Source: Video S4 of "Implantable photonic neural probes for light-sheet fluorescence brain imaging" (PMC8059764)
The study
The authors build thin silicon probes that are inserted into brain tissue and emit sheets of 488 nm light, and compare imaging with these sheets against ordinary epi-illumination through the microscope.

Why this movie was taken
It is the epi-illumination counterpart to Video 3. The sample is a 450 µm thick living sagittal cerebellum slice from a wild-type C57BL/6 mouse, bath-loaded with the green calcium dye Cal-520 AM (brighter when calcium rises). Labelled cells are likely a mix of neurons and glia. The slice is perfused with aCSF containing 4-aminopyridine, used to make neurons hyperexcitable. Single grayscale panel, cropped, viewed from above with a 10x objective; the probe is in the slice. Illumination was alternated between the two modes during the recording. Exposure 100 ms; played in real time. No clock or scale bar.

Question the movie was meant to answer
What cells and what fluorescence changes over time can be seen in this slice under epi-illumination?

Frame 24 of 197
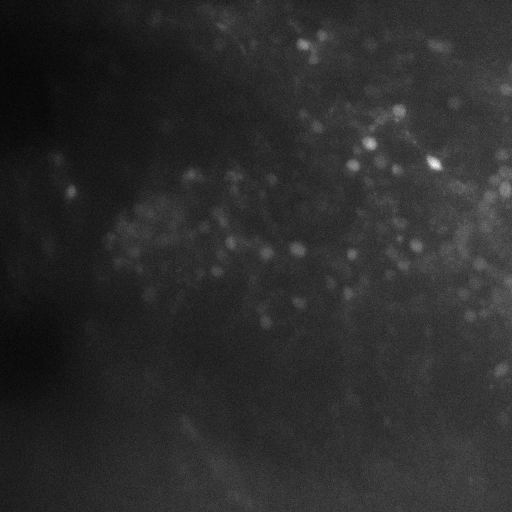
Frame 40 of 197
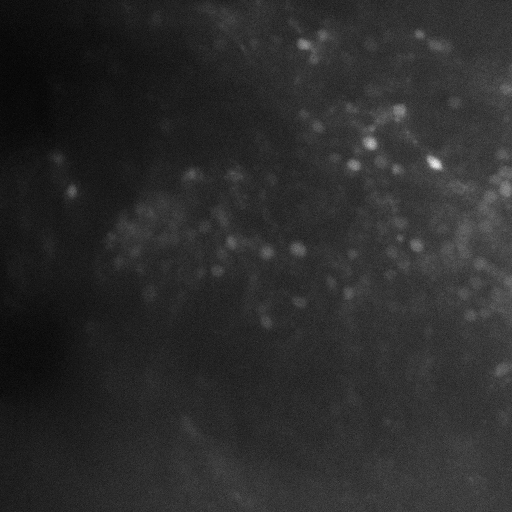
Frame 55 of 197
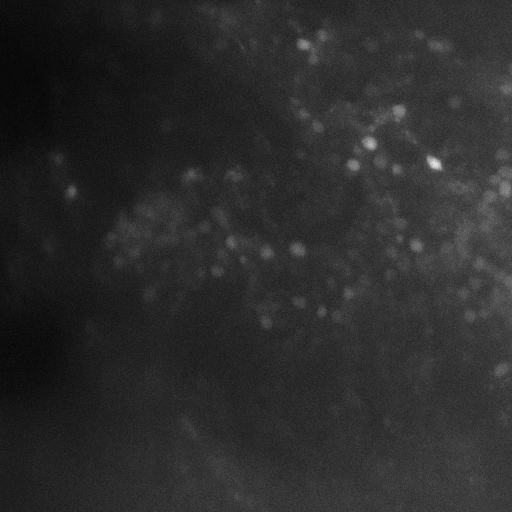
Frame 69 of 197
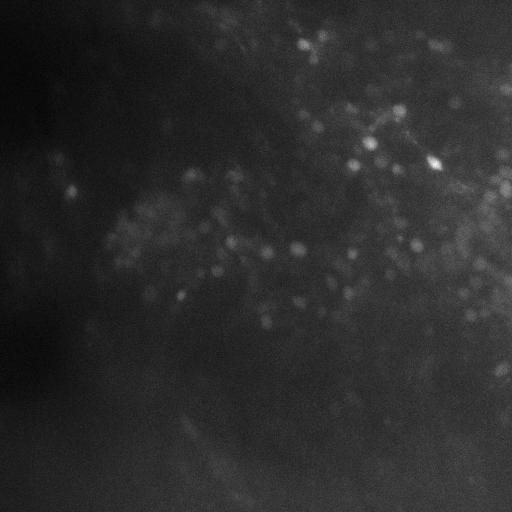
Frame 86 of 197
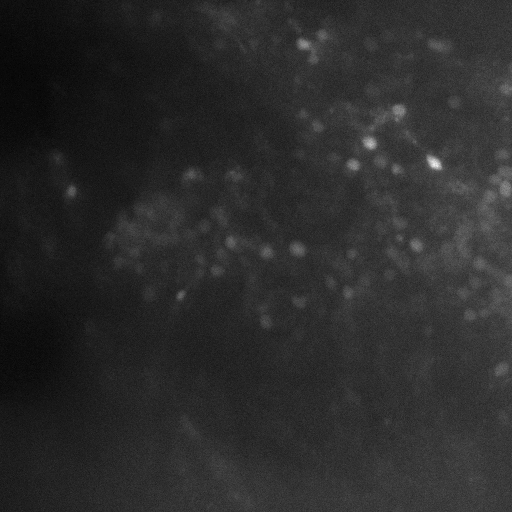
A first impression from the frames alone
A three-cell group re-forms after 12 s, though its strongest member can fire alone. Seen: the three rise within about a frame of each other at 23 and again at 146, but at 69 the strongest fires without the other two. Same-cell overlap therefore cannot explain the group. Inference: a shared input recruits all three only when strong or when inhibition allows it, while the strongest member has extra inputs or a lower threshold. Repeated small groups in a slice without sensory input would suggest a wired assembly that 4-aminopyridine replays.

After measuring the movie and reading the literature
Small cell groups repeatedly light up together
In a drug-excited slice of mouse cerebellum, three cells tens of micrometres apart switched on within about a tenth of a second of each other twice, in two of the nine flashes of the brightest cell, and a few other small sets of cells also lit up together more often than chance.

What cannot be shown comes first. No receptor blocker, no 4-AP-free control and no cell identification exist in these files, so the cause is untested. The full triplet did not re-form in Video 3: zero of six events of the strongest cell.

The observation itself is real. A strong small soma (S), a neighbour about 23 µm away (N) and a third about 60 µm away (H) step up within about one frame at frames 23 and 146. At 69 S rises almost as far while N and H stay at baseline. Field brightness is flat, drift negligible and nothing is clipped. "Alone" needs narrowing: a dim spot P, about 25 µm away, joins S at 69 and in eight of nine S events over both movies. It may be a separate cell or a process of S.

The triplet occurs in two of nine S events. By chance, any recurring triplet appears in about 1-2% of surrogates, whether onsets are shifted or only jittered locally, but in 12% with a looser window. On its own it is modest evidence.

Recurring small groups in this field stand on firmer ground. Video 3 has three recurring triplets and 17 recurring pairs, against null means below 0.1 and 7. One pair about 90 µm apart co-fires in 11 of 13 events. The paper's own Cells 4 and 1 co-fire in five of seven. All of this is one slice and one field.

The simplest explanation is a shared excitatory input with unreliable followers, at about 55%. Unipolar brush cells burst in unstimulated mouse slices, and granule cells receive bursts attributed to them; they are said to be able to synchronise granule-cell ensembles. Mossy-fibre endings excited by 4-AP would serve as well, and direct coupling is not excluded. The idea that all three join only when the input is strong gains no support, since S's step hardly differs (36.9 against 34.6). "Replay of an assembly" goes beyond the data.

The source plots S as Cell 6, with these three events, and plots the Cells 1 and 4 pair, but I found no comment on co-firing in the passages read. The nearest opened paper, PMC3995049, images evoked granular-layer activity; what remains is repeat co-firing without stimulation. This is a new case of a known kind. The authors' full 240 s recording would test recurrence; blocking AMPA/NMDA receptors would test shared input.

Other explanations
1. Chance co-onset of this triplet, about 20%. For: two recurrences only; 0 of 6 in Video 3; P = 0.12 at +/-2 frames. Against: P = 0.012-0.021 at +/-1 frame under three nulls; other groups and pairs exceed chance in both movies.

2. Direct coupling (synapses or gap junctions between members), about 12%. For: tight pairs S-P (8 of 9) and A-B (11 of 13); B often leads A by one frame. Against: coupling should not leave N and H flat at 69 when S's step is as large. Not tested.

3. Parts of one cell or axon, about 5% for S-N-H, about 40% for S-P. Against for the triplet: N and H flat at 69; H fires without S in Video 3. Against for S-P: P fires alone at 105 in Video 3 and fails at 226.

4. Illumination, scatter or drift, about 2%. Against: flat field mean, drift <=0.2 px in the main movie, discrete spots in the triggered maps. Video 3 does drift, by up to about 1.2 px, less than the ROI radius.

5. Glial calcium, about 3%. Against: rise within one frame, half-decay 15-21 frames, small round spots. Not excluded, since the paper says labelled cells may include glia.

The remaining 3% is left unassigned.

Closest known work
PMC3995049 (opened at passages), the nearest. Calcium imaging of many granule cells in acute cerebellar slices; active cells increase with gabazine and fall with APV/NBQX. Same: multi-cell granular-layer activity limited by inhibition. Differs: evoked by stimulation. Left as new: repeat co-firing of small sets without stimulation, under 4-AP, in one field.

PMC4612437 (opened at passages). Spontaneously bursting unipolar brush cells and granule cells with synaptic bursts putatively from them. Differs: single-cell recordings.

PMC10945699 (opened at passages). States that unipolar brush cells have the capacity to synchronise large granule-cell ensembles. Differs: anatomy and modelling.

PMC2464818 (opened at passages). Spontaneous multineuron calcium patterns in hippocampal networks. Same kind, other tissue.

PMC9197391, PMC8376248, PMC12295800 (search openings only). Cortical ensembles; 4-AP seizure-like events. Leads, not tests.

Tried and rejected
Illumination jump, drift, clipping: rejected for the main movie. Slow population rate changes as the source of coincidence: rejected by local jitter. Field-wide synchrony: rejected; at most 8 of 122 ROIs start within 3 frames, and total coincidences are only borderline (P = 0.053 and 0.057). Repeat of the full triplet in Video 3: looked for and not found. At exact-frame tolerance Video 3 gives 0 recurring triplets, and at +/-2 frames P of any triplet is 0.32 there and 0.12 here. S-H in Video 3 is not significant (P = 0.09). Bright cell R (350,108) starts two frames after 23 and is absent at 146: not a member. The blind detector missed P (merged with a neighbour); it was measured by hand and its 23 event is detected one frame early, though the step itself is clear (5.8 to 10.9). Correction: I first said my Cells 1 and 4 check had failed; that came from a misplaced Cell 4 ROI and an assumed 0.10 s frame. With the ROI moved to (222,222) and 0.11 s, onsets match the figure.

